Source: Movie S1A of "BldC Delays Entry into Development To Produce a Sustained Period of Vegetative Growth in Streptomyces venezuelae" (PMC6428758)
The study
The authors delete the gene bldC in this filamentous bacterium and compare the mutant with the wild type and a complemented strain, using electron microscopy, time-lapse imaging and gene-expression methods, to learn what BldC does in the life cycle. The species can complete its life cycle in liquid culture, so it can be followed live.

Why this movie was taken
It is the wild-type reference for the time-lapse series; the mutant and the complemented strain are in other movies. The strain carries FtsZ-YPet, a fluorescent fusion to a cell division protein, but this file is the transmitted-light (DIC) channel only, so no fluorescence is shown; the YFP channel is a separate movie. Cells grow in liquid MYM medium in a microfluidic system. Single grey panel, one image every 30 min (150 ms exposure), played at 5 frames per second. The clock at bottom left (hours:minutes) runs from 01:00 to 22:30. No scale bar is visible.

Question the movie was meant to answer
How does the wild type grow and change in form over this period, and when do any changes occur?

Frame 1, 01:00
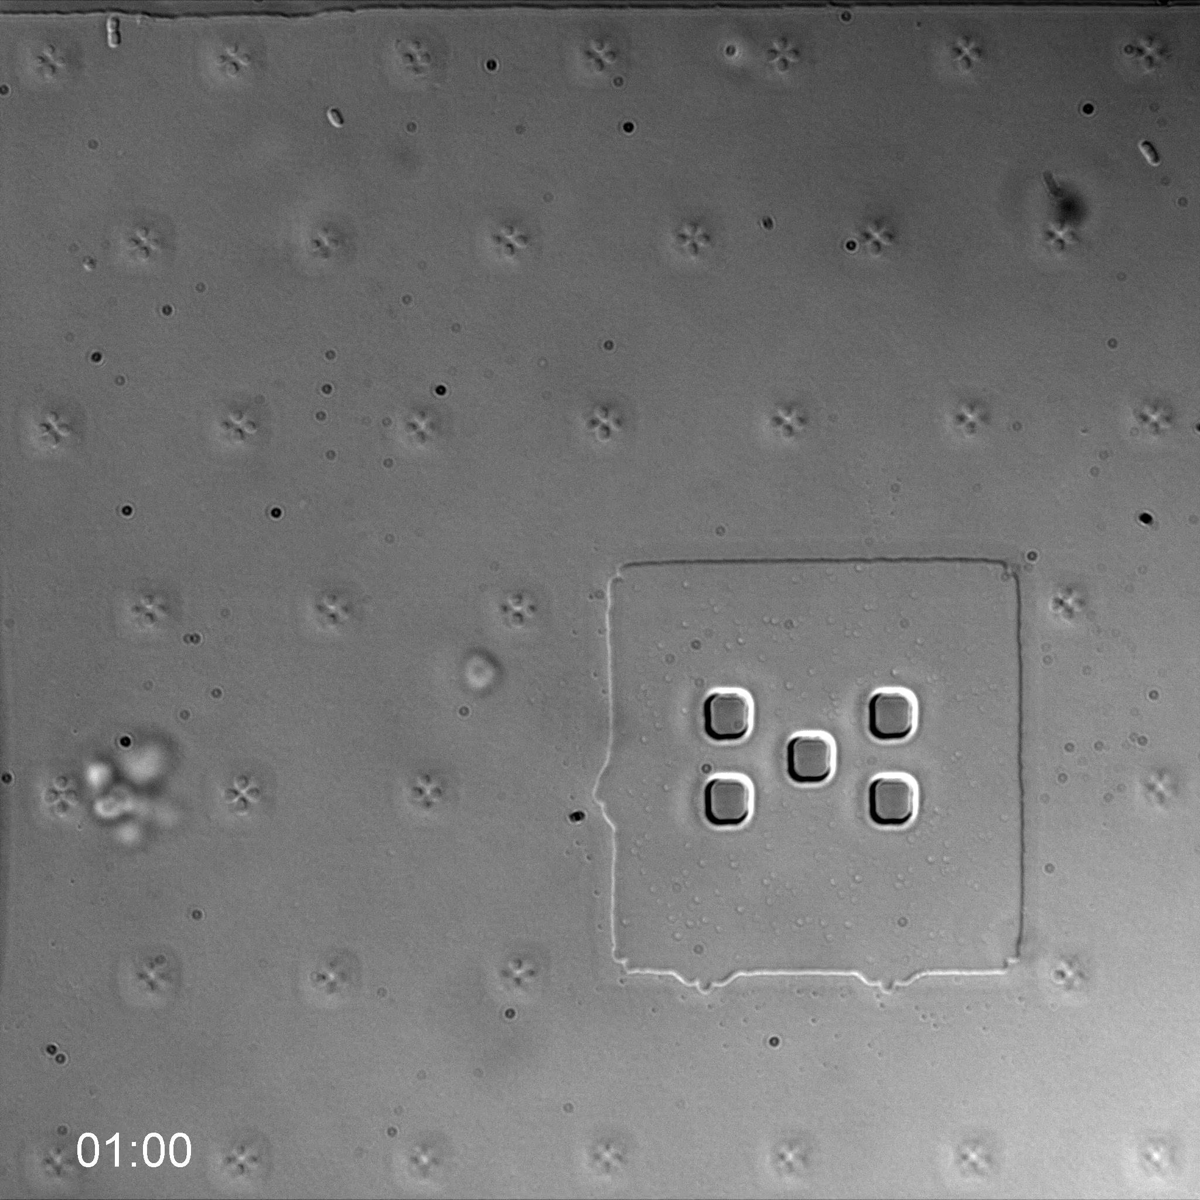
Streptomyces venezuelae is a filamentous bacterium that starts life as a dormant spore. From other work, a spore rehydrates and pushes out one or two germ tubes, which extend by inserting new wall at their tips, a process organised by DivIVA. Branching then builds a mycelium whose few cross-walls leave long, multigenomic compartments. Later, sporulating hyphae assemble ladders of FtsZ rings, and near-synchronous septation divides each hypha into a chain of unigenomic spores. Developmental regulators, BldC among them, set when growth gives way to sporulation. This wild-type strain provides the normal timetable against which loss of bldC can be judged. FtsZ-YPet cannot be seen here, so DIC must reveal development through cell shape alone.

At 01:00 the culture is at or very near the start of that cycle. No branched hyphae are visible, only a few scattered, short, refractile ovals and rods in the upper part of the chamber, probably spores, spore pairs or barely germinated cells. DIC alone cannot separate these states, and many of the small round specks may not be cells at all. The regular posts and the square pad belong to the microfluidic device. With so few founders, early growth should be traceable to individual cells.

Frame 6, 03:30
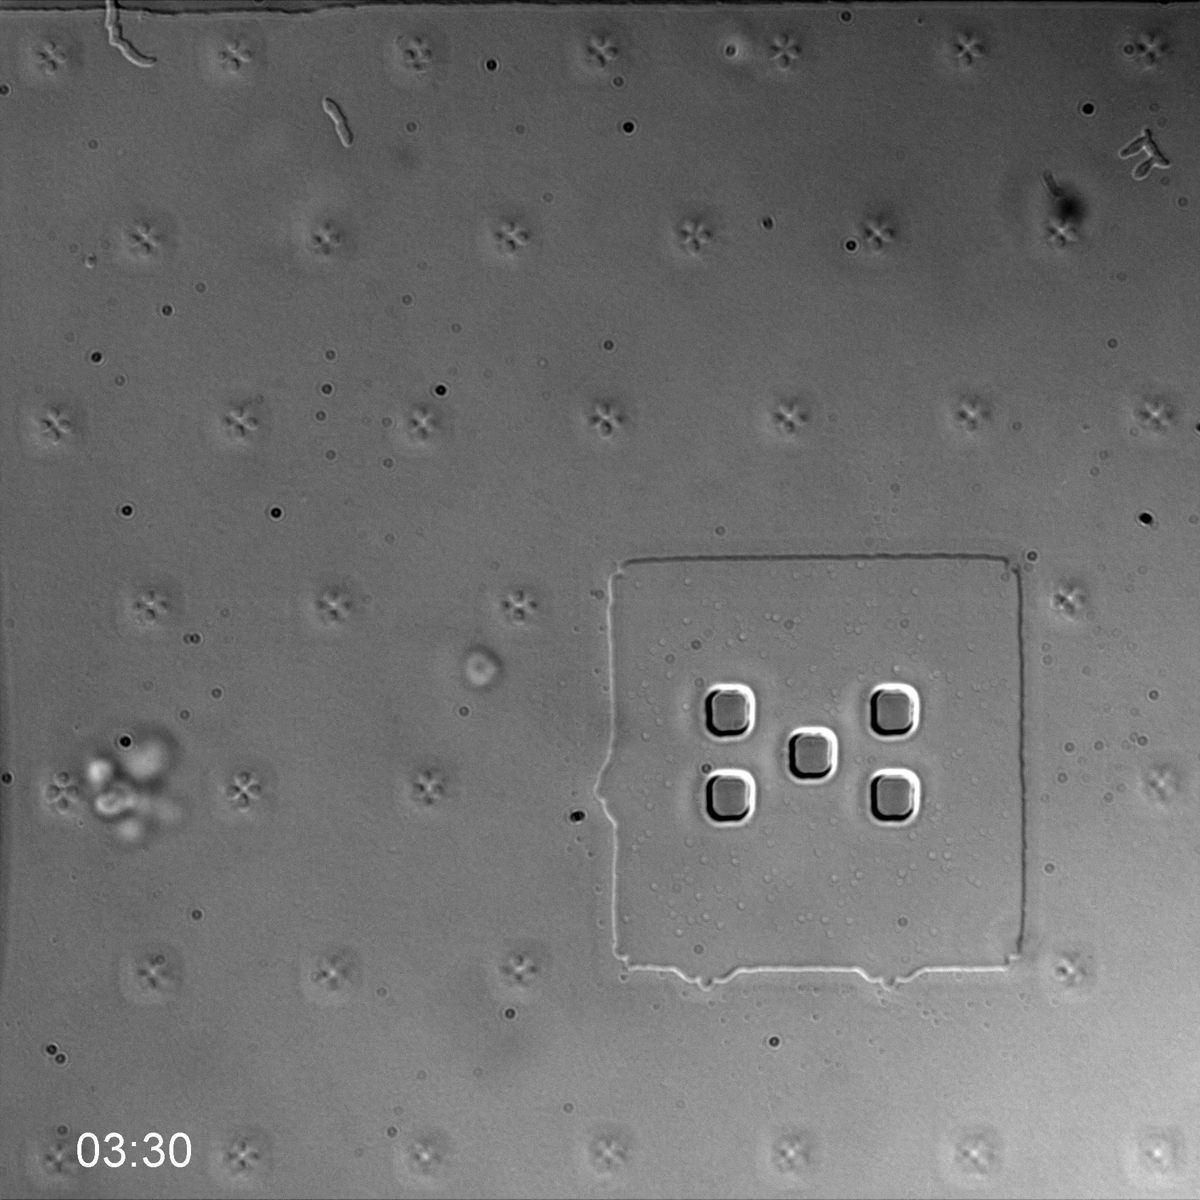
The three founders are germinating and have switched to polarised growth, which confirms them as living spores or small spore groups. They change little at 01:30. Two break dormancy together: by 02:00 the one at the chamber edge has put out a tip and reaches past the edge, and the third already bears small outgrowths at both ends of its body. The middle one follows from about 02:30 and is now roughly two and a half times its starting length. By 03:30 the third carries two clear tubes side by side and shorter projections at its ends. So many outgrowths from one small body suggest a short chain or pair of spores, each germinating separately, though early branching is possible.

New wall is probably being inserted at DivIVA-marked tips, powered first by stored reserves and then by the medium. The slightly staggered starts probably reflect differences in when individual spores leave dormancy. The round specks and the out-of-focus clump stay unchanged, so they are probably debris or non-growing material. No spore-forming constrictions are visible; this is vegetative outgrowth.

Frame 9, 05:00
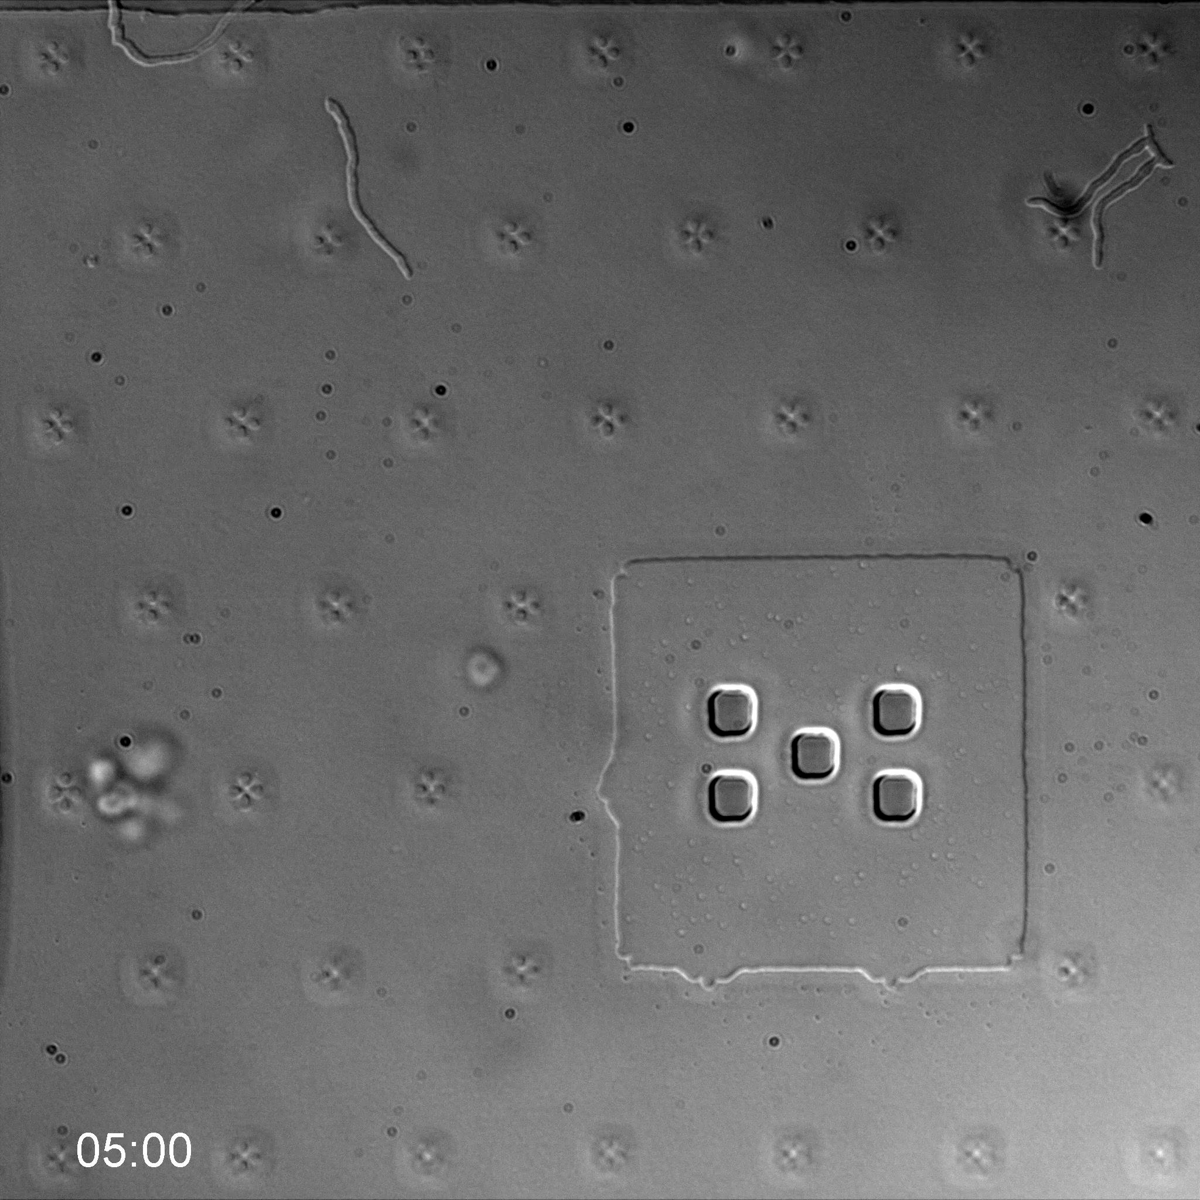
The germlings are now extending fast as young vegetative hyphae, and they are speeding up. The middle one goes from roughly a spore-chain's length to nearly four times that in 90 minutes, adding more in each half hour than in the one before. Its original end stays put while the opposite end advances, so growth is largely from one pole. The acceleration probably means that the lengthening cytoplasm, with more ribosomes and replicating chromosomes, supplies more wall precursor to a single tip.

In the multi-tube germling, two neighbouring tubes elongate side by side while its other short projections barely grow, so only some potential poles are active. Both tubes bend near a post, probably deflected by it, and the small dark spur there was already present, so it is not a new branch. The edge hypha has curved back out of the chamber. Hyphal width stays roughly constant, with no clear lateral branches or sporulation constrictions yet.

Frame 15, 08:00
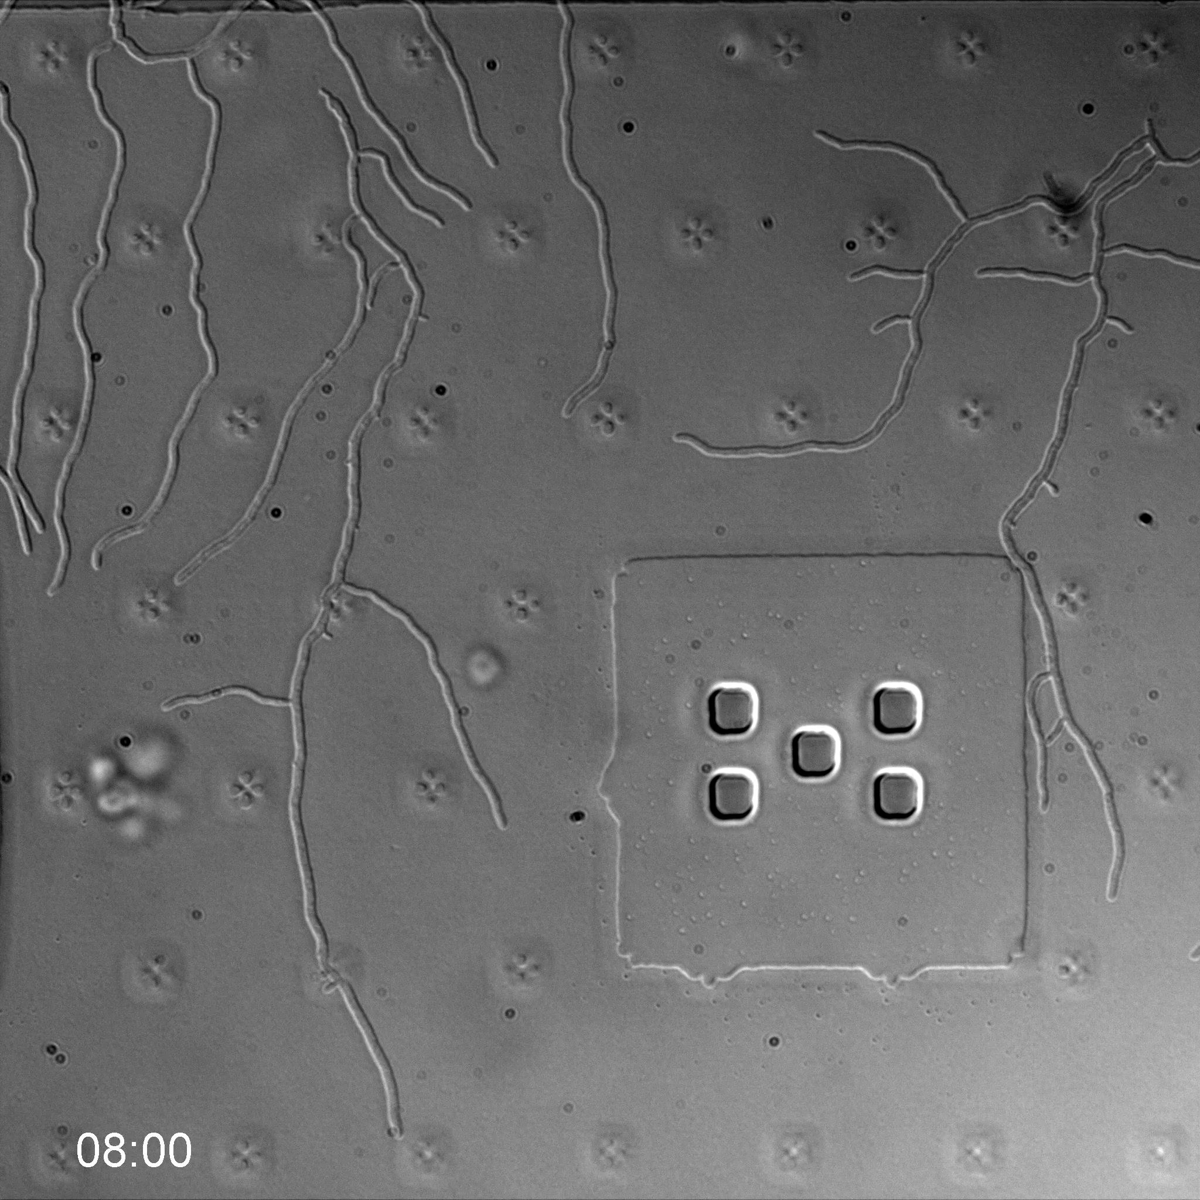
The young hyphae have become a branching mycelium, so growth now rises by adding tips more than by speeding up each one. The middle hypha's leading tip advances about 70% faster in the half hour before 06:30 than in the one before 05:00, then gains only about another fifth by 08:00, suggesting that its wall-building machinery is nearing its limit. Lateral branches then take up the extra synthetic capacity. They start on the edge hypha by about 05:30 and on the other two by 06:30, well behind the tips, and many more follow.

In other *Streptomyces*, DivIVA fragments shed from a growing tip seed later branches, while established tips extend at near-constant speed [PMC3297577], which fits this pattern, though DIC cannot show it. The middle hypha's original end barely extends, but another outgrowth of the multi-tube germling has now elongated out of view, so quiet poles can activate late.

Further hyphae enter from beyond the chamber edge. Many advance in a similar direction, perhaps guided by medium flow or confinement. No sporulation constrictions are visible; development remains vegetative.

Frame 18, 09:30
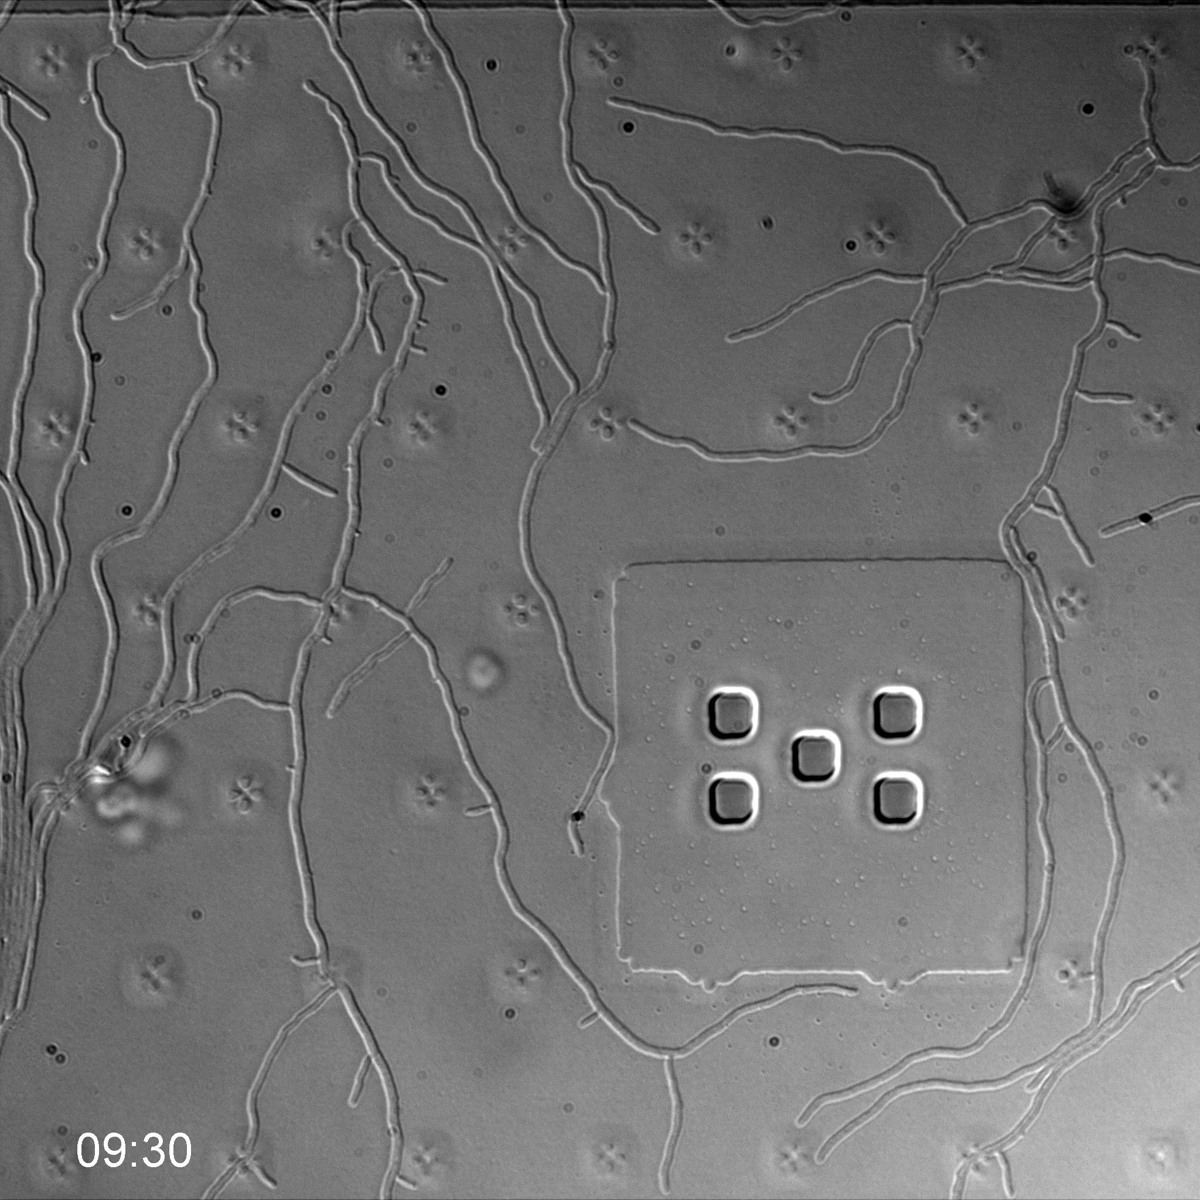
The mycelium is now multiplying its growing tips quickly, and each new tip draws on an already long, well-fed hypha. The middle hypha's right-hand branch sweeps beneath the pad and, after 09:00, forms a side branch close behind its tip. Within half an hour that branch grows almost as far as its parent, so new poles can reach full speed almost at once. Other lateral buds stay as stubs.

Rates also differ between older tips. The fastest advance steadily, but one leading arm of the multi-tube germling almost stalls while branches behind it lengthen. Its wall-building machinery may have weakened locally; DIC cannot show why. A short projection of the same germling has begun extending, strengthening the case for late pole activation.

Hyphae converge at the chamber's left side and run in parallel bundles, probably steered by obstacles and confinement. They look smooth, but smooth outline does not prove vegetative state: the companion FtsZ-YPet channel of this field shows closely spaced rings in one hypha descending from the chamber edge by 09:00-09:30, just as its tip meets a neighbour. Elsewhere FtsZ forms only scattered rings, as expected of vegetative cross-walls, so commitment is beginning in a single hypha.

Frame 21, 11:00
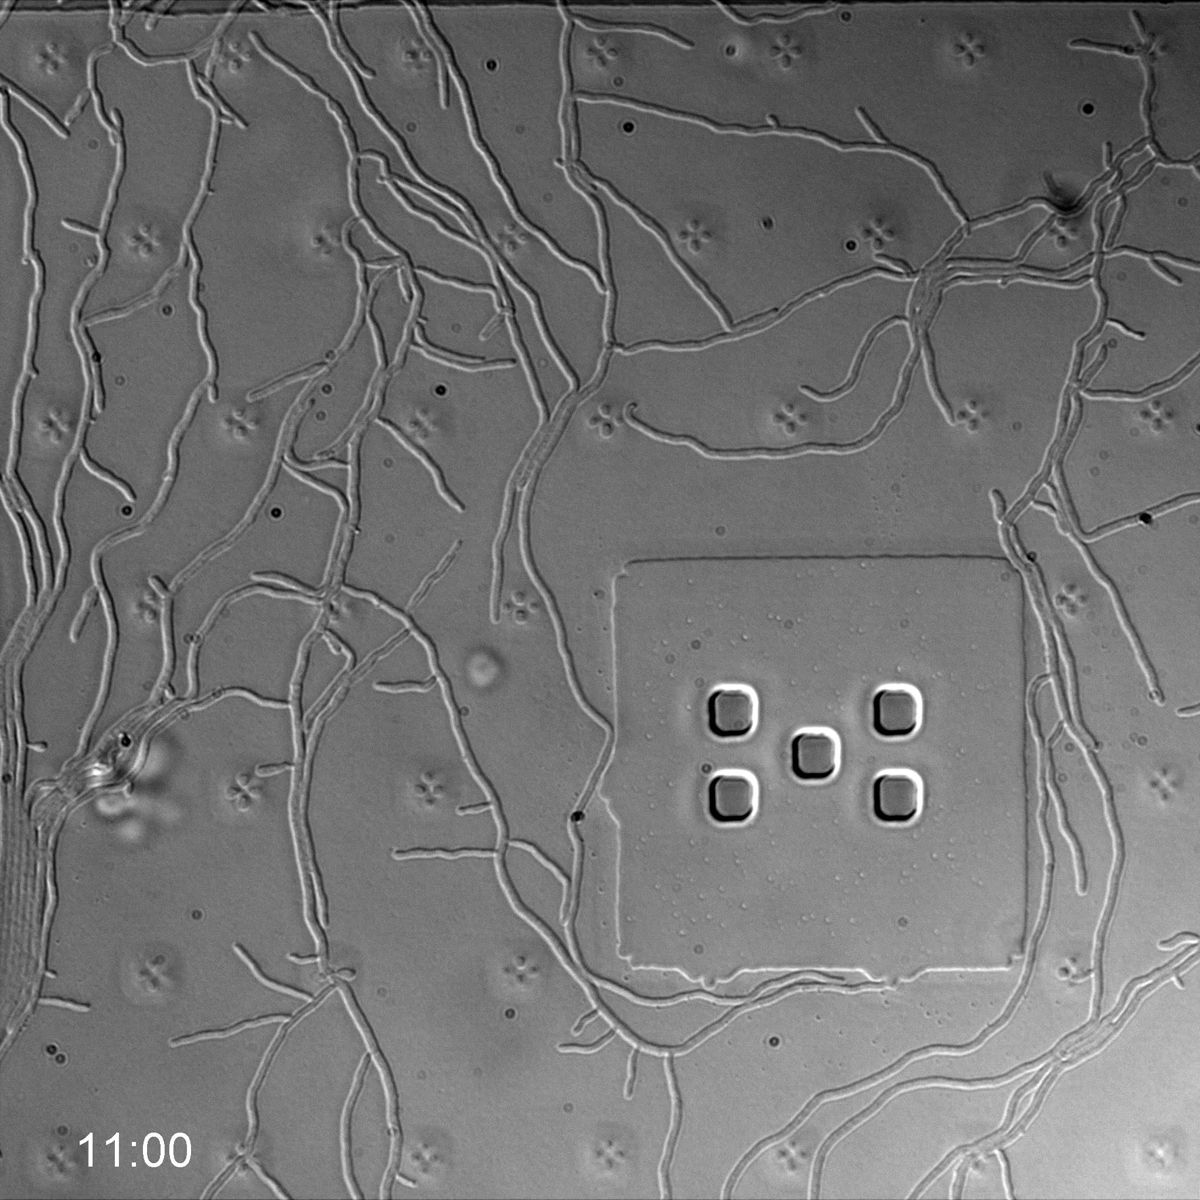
The mycelium is now filling in behind its fronts, as old hyphal walls that had long stopped elongating form new growth poles. Branches emerge along stretches laid down hours earlier, most densely in the left half and around the lower fork. On the hypha left of the pad, two branches leave nearly the same site in opposite directions by 10:00, while a stub just behind them barely grows. Other stubs from 09:30 have lengthened several-fold, and the middle hypha's original end, almost quiet since germination, is now extending, so some poles were delayed rather than aborted. Tips may compete for DivIVA or wall precursors, though DIC cannot test this.

Tips that meet another hypha often turn and follow it. One side branch reaches its neighbour by 10:00 and then runs down its flank; the hypha beside the pad bends under it by 10:30. This looks like steering by contact, not fusion. One arm of the multi-tube germling remains stalled above the pad.

Outlines are still smooth, yet development has begun to split. The companion FtsZ-YPet channel shows regular ring ladders by 11:00 in hyphae descending from the chamber edge, in the trunk they join and in part of the multi-tube germling. The first laddered hypha has not advanced past its neighbour since 09:30, while ring-poor branches keep growing. In other work, sporogenic hyphae stop extending as their Z-rings form [PMC4852455].

